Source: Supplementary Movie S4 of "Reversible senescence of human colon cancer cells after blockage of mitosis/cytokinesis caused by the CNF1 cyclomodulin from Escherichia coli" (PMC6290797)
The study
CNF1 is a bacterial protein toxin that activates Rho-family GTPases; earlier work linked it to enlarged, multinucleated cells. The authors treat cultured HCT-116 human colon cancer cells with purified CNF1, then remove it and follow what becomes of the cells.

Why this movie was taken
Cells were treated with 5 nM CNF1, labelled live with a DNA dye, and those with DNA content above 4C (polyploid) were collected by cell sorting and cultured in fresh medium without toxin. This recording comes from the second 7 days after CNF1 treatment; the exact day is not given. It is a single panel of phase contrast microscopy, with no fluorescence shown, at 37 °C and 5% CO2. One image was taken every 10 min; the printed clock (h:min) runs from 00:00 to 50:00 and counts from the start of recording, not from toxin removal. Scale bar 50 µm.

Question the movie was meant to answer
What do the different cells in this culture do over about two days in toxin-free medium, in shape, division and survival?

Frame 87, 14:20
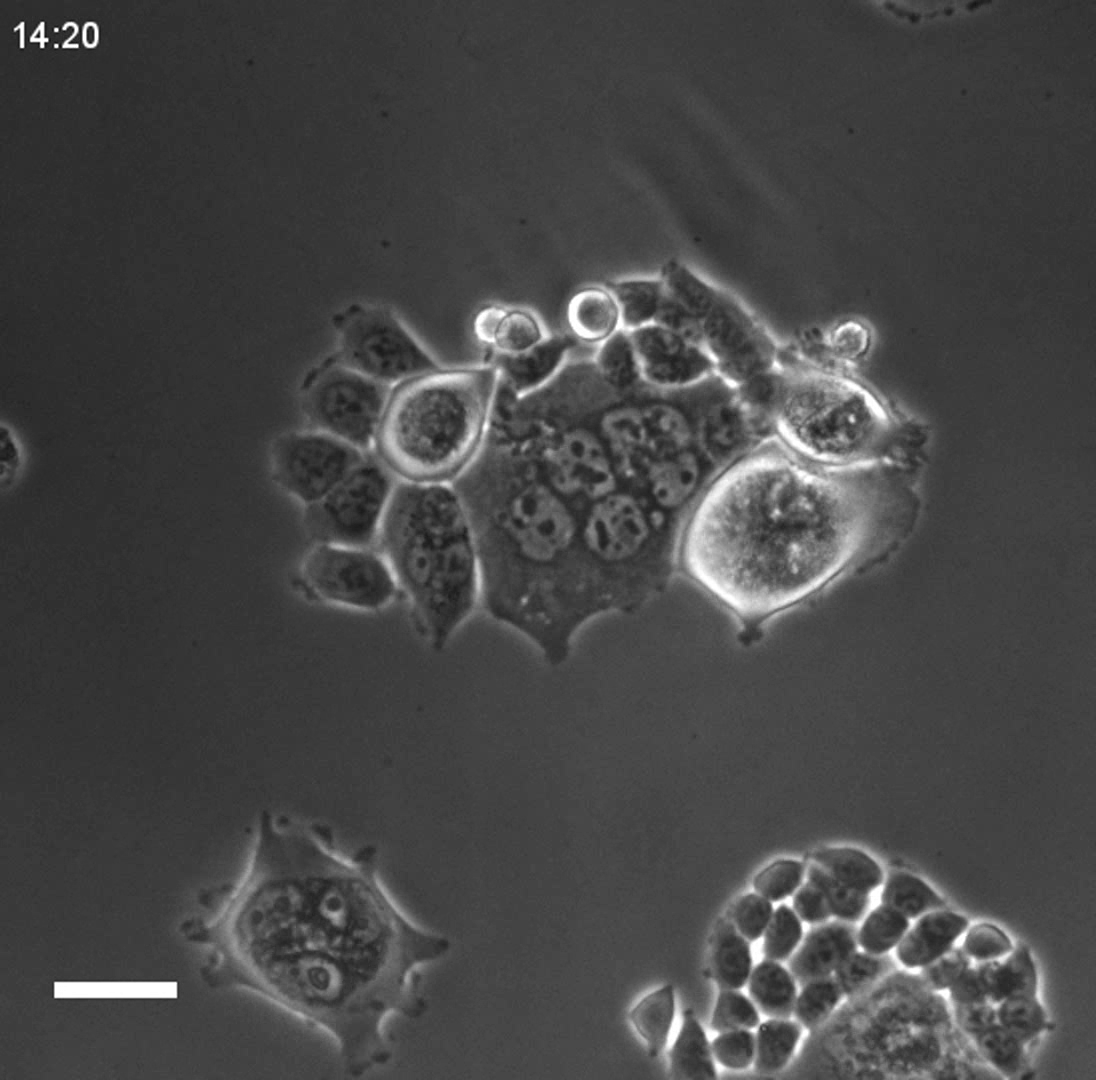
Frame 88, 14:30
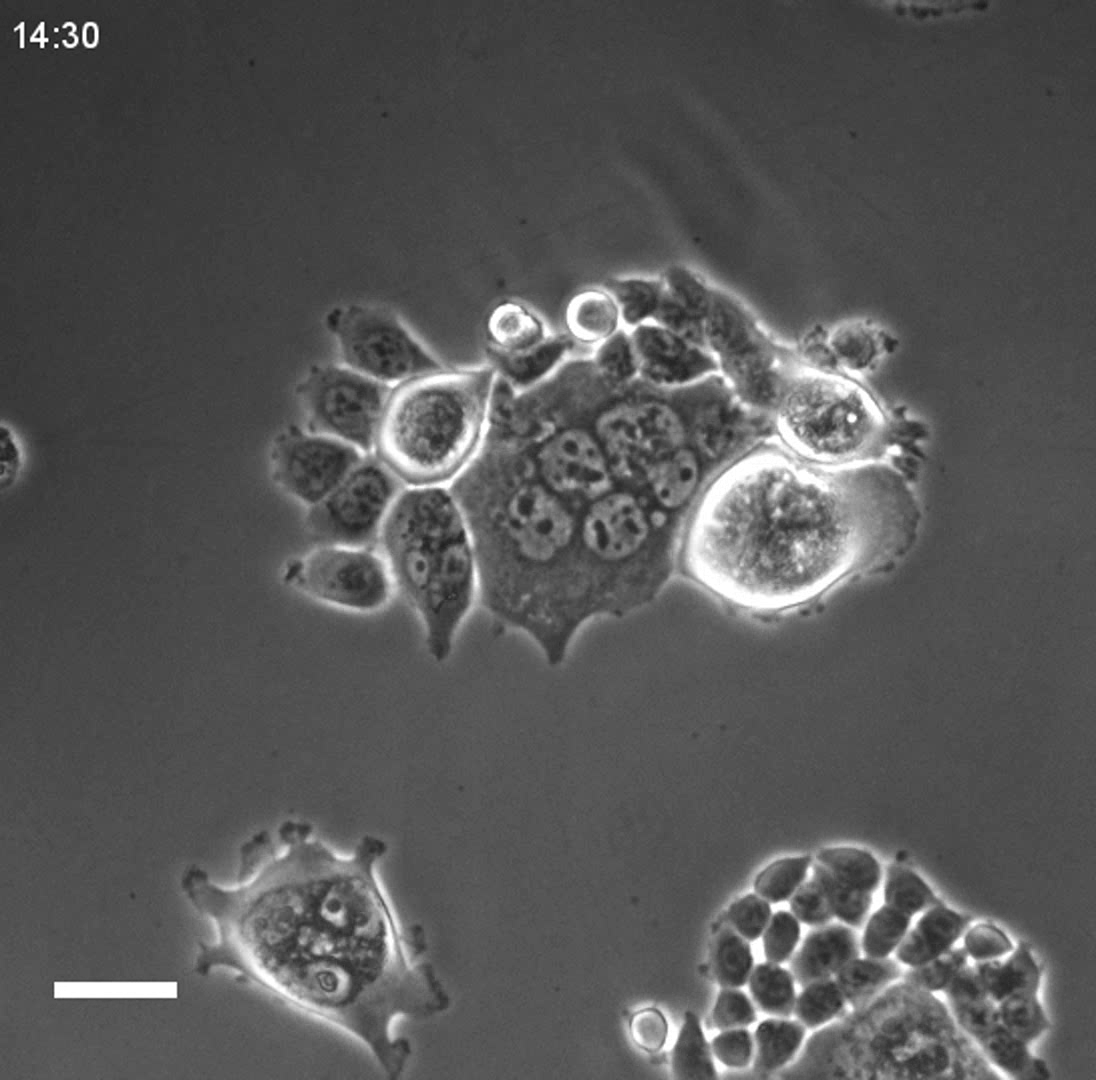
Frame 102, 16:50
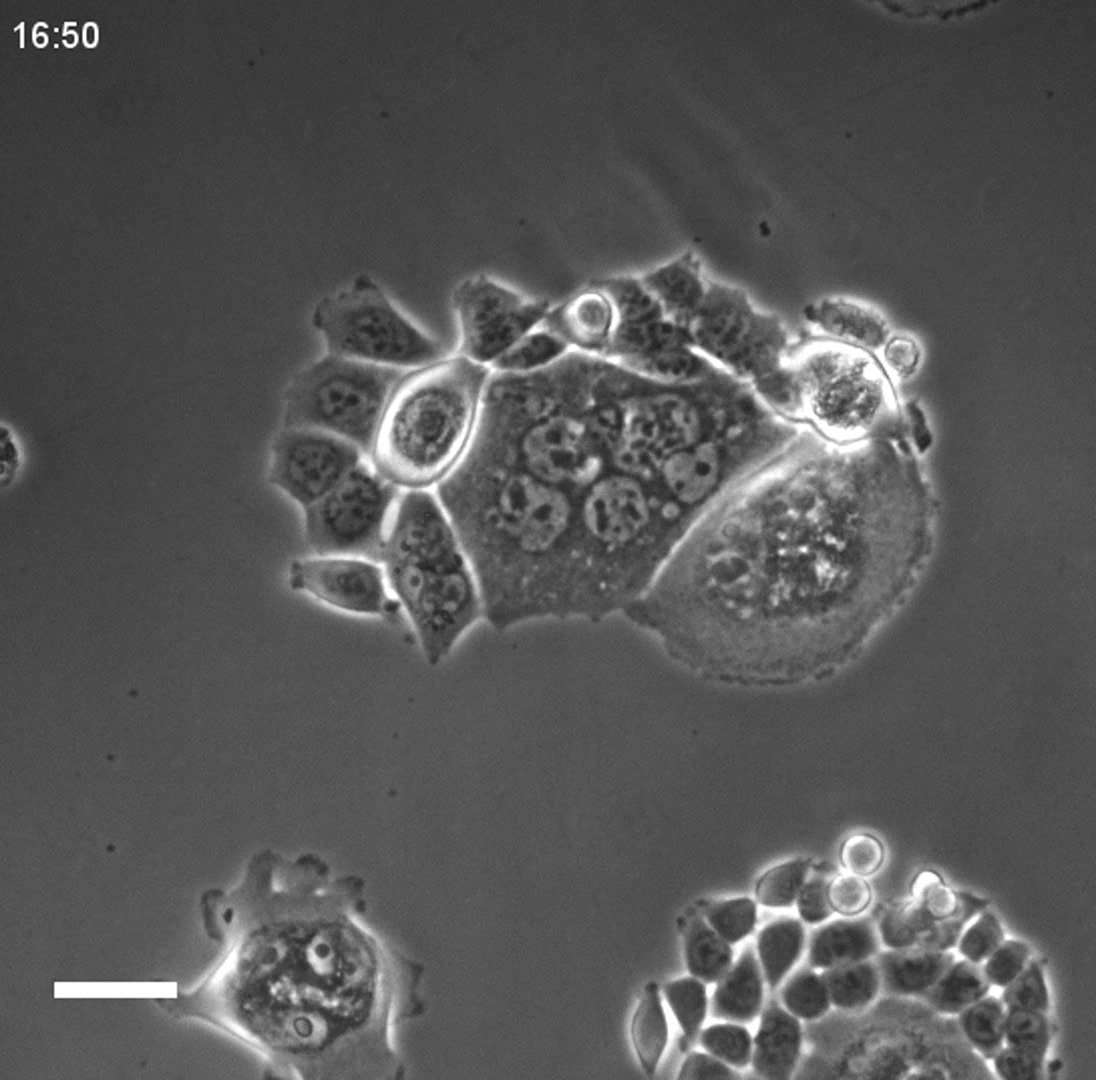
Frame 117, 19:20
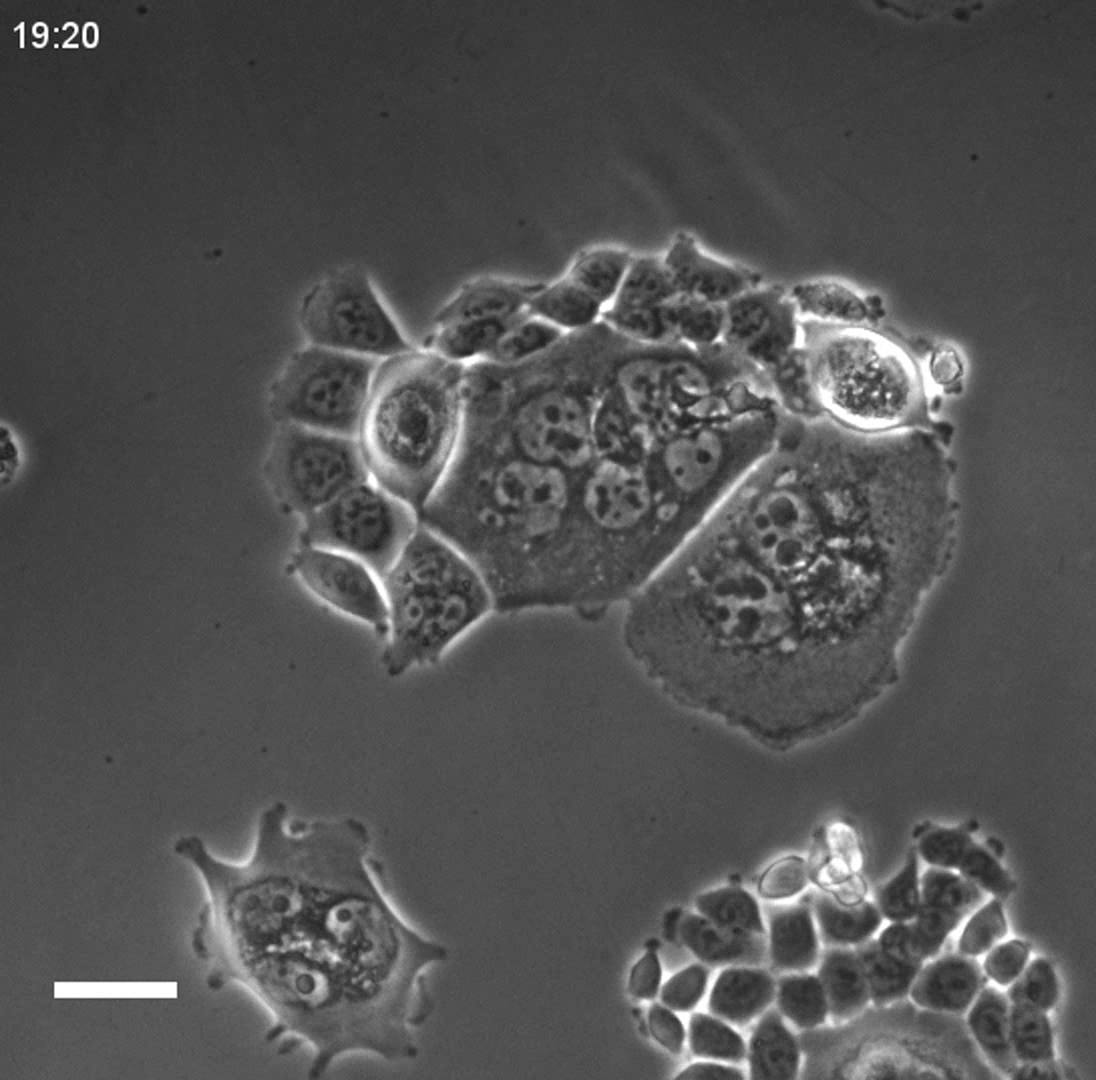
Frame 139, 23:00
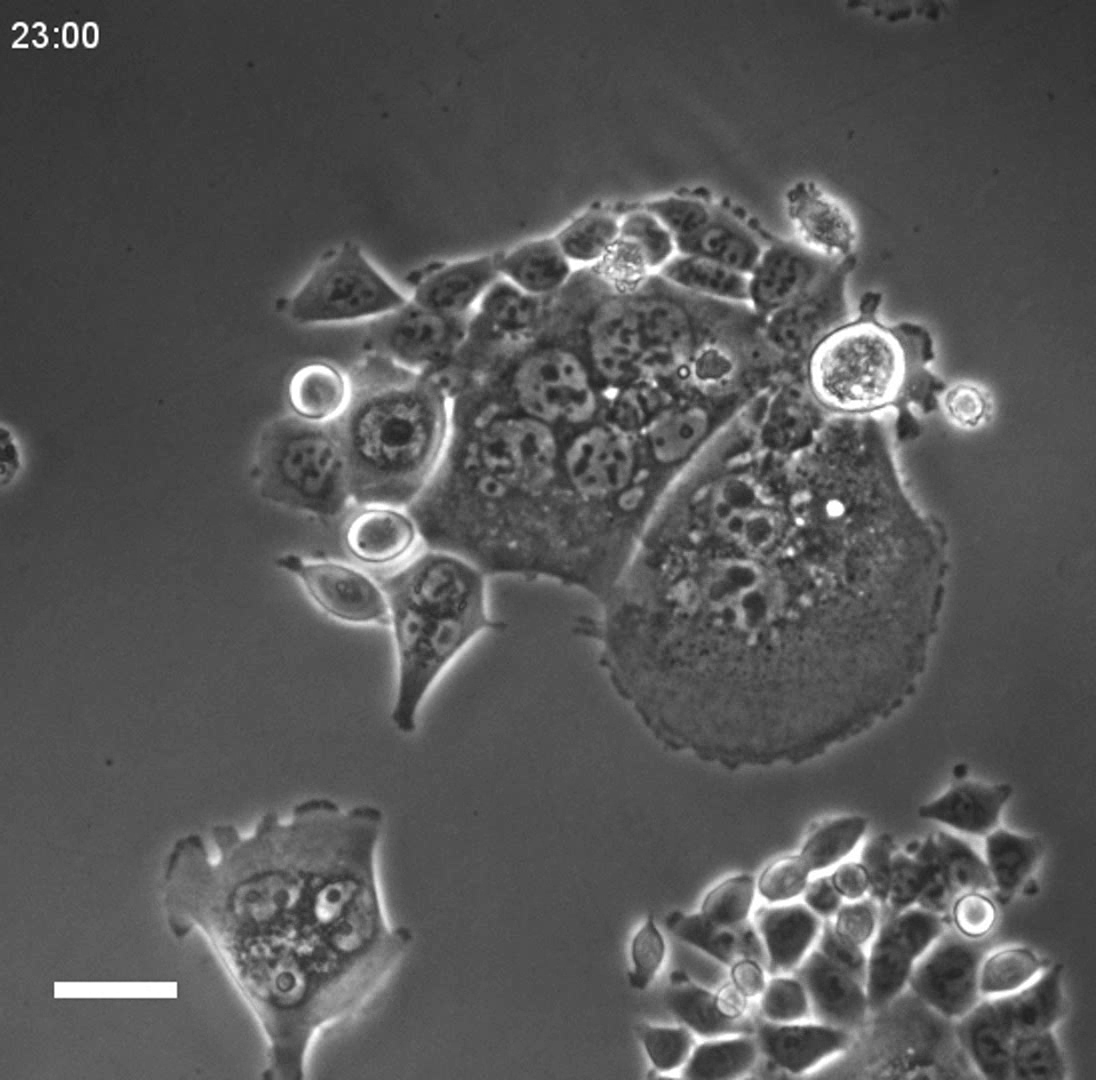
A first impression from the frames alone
Small nucleus-like bodies accumulate in a giant that never rounds: possible nuclear budding in interphase. Seen: about five large nuclei at the start, one or two small pale bodies beside them from about 14:00, and by about 33:00 many small round or bean-shaped bodies, some with a dark spot like a nucleolus. The main nuclei become lobed and crowded. The giant stays spread throughout, so these bodies cannot be explained by a mitosis here. Established: micronuclei normally arise at mitotic exit, and CNF1-treated HCT-116 cells can carry them. Inference: nuclei may be budding or fragmenting in interphase, which could change genome content without division. Vacuoles, lysosomes, or lobes coming into focus as the cell thins are the alternatives.

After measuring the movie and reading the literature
Most of a giant's extra nuclei came earlier
In one toxin-survivor giant cancer cell with five large nuclei, five of the seven small nucleus-like outlines counted late on were already there before the time they were said to appear, two more arose beside or from small bodies already present, and no budding from a large nucleus was seen.

What cannot be tested comes first: the movie has no DNA or envelope label and no depth, so whether the small bodies are nuclei is inferred, and everything below concerns one giant cell.

The giant holds five large nuclei and never rounds up. The first reader saw small bodies accumulate from about 14 hours (frame 86) and suggested budding in interphase. The bodies are real, but of about seven outlines counted near frame 158, five were present earlier. Tracking each body back and then forward again returns all five to within 5 pixels from frame 80, four from frame 60 and three from frame 36, while two control patches of cytoplasm miss by 15-33 pixels. Enlarged crops show two of them in the first frame, but no body passes the round-trip test that far, so identity at frame 1 rests on the eye. Correlation scores did not separate bodies from controls and are not used.

The other two outlines go against simple pre-existence. A bead appears on top of body D at frames 130-136 and stands apart by about 142-146; body E becomes two touching beads at frames 148-160. Each could be a small body constricting, or a hidden one turning into view. Neither is seen to leave a large nucleus. The lower pole of the left nucleus does become mottled and cleft at frames 141-163, the one place where fragmentation stays open. The large nuclei still number five at the end.

Two bodies were measured and both look larger later: B from about 37-57 to 75-84 square micrometres, A from about 14-30 to 37-59, with failed fits and uncontrolled focus. A cell crossing the cluster from about frame 96 and a dead body lying over it add to the crowding, and a display jump at frame 88 coincides with the claimed onset.

The best reading is persistent micronuclei that predate the claimed onset; their origin in an unfilmed failed mitosis is inference. The source paper reports micronuclei in about 38% of CNF1-treated cells by DNA stain and does not mark these bodies in its stills of this movie. Supplementary figures show only untreated cells and DNA content. Live imaging elsewhere shows that micronuclei mostly persist; interphase budding is known in other settings, but nothing here requires it. One giant in Movie S3 shows no clear accumulation; Movies S1 and S2 were only sampled.

What remains as new is narrow: apparent swelling in two bodies and apparent constriction in two. DNA and lamin reporters with z-stacks would decide it.

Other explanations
1. Budding or fragmentation of a large nucleus in interphase. For: mottling and cleft of the left nucleus at 141-163; D's extra bead appears beside that nucleus. Against: 0 detachments from a large nucleus seen; the bead is aligned with D and appears before the mottling. Probability 0.08 for any body.
2. Constriction or splitting of existing small bodies. For: 2 events (D at 130-146, E at 148-160) and dumbbell shapes in A and C. Against: each could be a hidden or overlapping body turning into view; C is still joined at frame 301; no z data. Probability 0.4 that at least one is a true split. It can hold together with the best explanation.
3. Vacuoles, lysosomes or lipid. For: A, C, D and E lack a clear nucleolus, and edge beads turn very bright at 226-246. Against: B keeps nuclear grey level and a central spot. Probability 0.1 for B, 0.3 for the smallest.
4. Focus or display change. It contributes near frame 88, but bodies are tracked across it. Not sufficient alone.
5. Overlay by a crossing cell and dead debris. Seen; explains central and lower-right objects, not A-E.

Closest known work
Nearest for these cells: PMC6290797 (opened, source), micronuclei by DAPI at 72 h, not followed live.
Nearest for behaviour: PMC7502055 (opened), HeLa H2B-GFP after etoposide, most micronuclei persist unaltered over up to 96 h. Same: persistence. Differs: DNA label, cell type; swelling or dumbbells not in the passages read.
PMC2851613 (opened): HeLa, hydroxyurea; micronuclei after mitosis persist; buds also protrude in interphase (147/344 buds), conversion to micronuclei rare.
PMC3206950 (opened): interphase budding coupled to large membrane blebs; not evident in HCT116 after serum.
PMC9957731 (opened): polyploid giant ovarian cancer cells with fragmentation and micronuclei after abortive mitosis, and nuclear budding.
PMC11394378, PMC5177773: search openings only.
Left as new: apparent swelling (2 bodies measured) and apparent constriction (2 events) of small bodies in one unrounded CNF1-survivor giant, without a DNA label.

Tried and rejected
Automatic thresholding merged the bodies with cytoplasm in nearly every frame (first attempt failed). Areas on tracker positions were unreliable because the tracker drifted. Template correlation was dropped as evidence after a cytoplasm control scored as high as the bodies. Round-trip tracking to frame 1 failed for all five bodies. A detached piece of the left nucleus was looked for at frames 141-163 and not found by eye. No blind or automatic count was obtained.

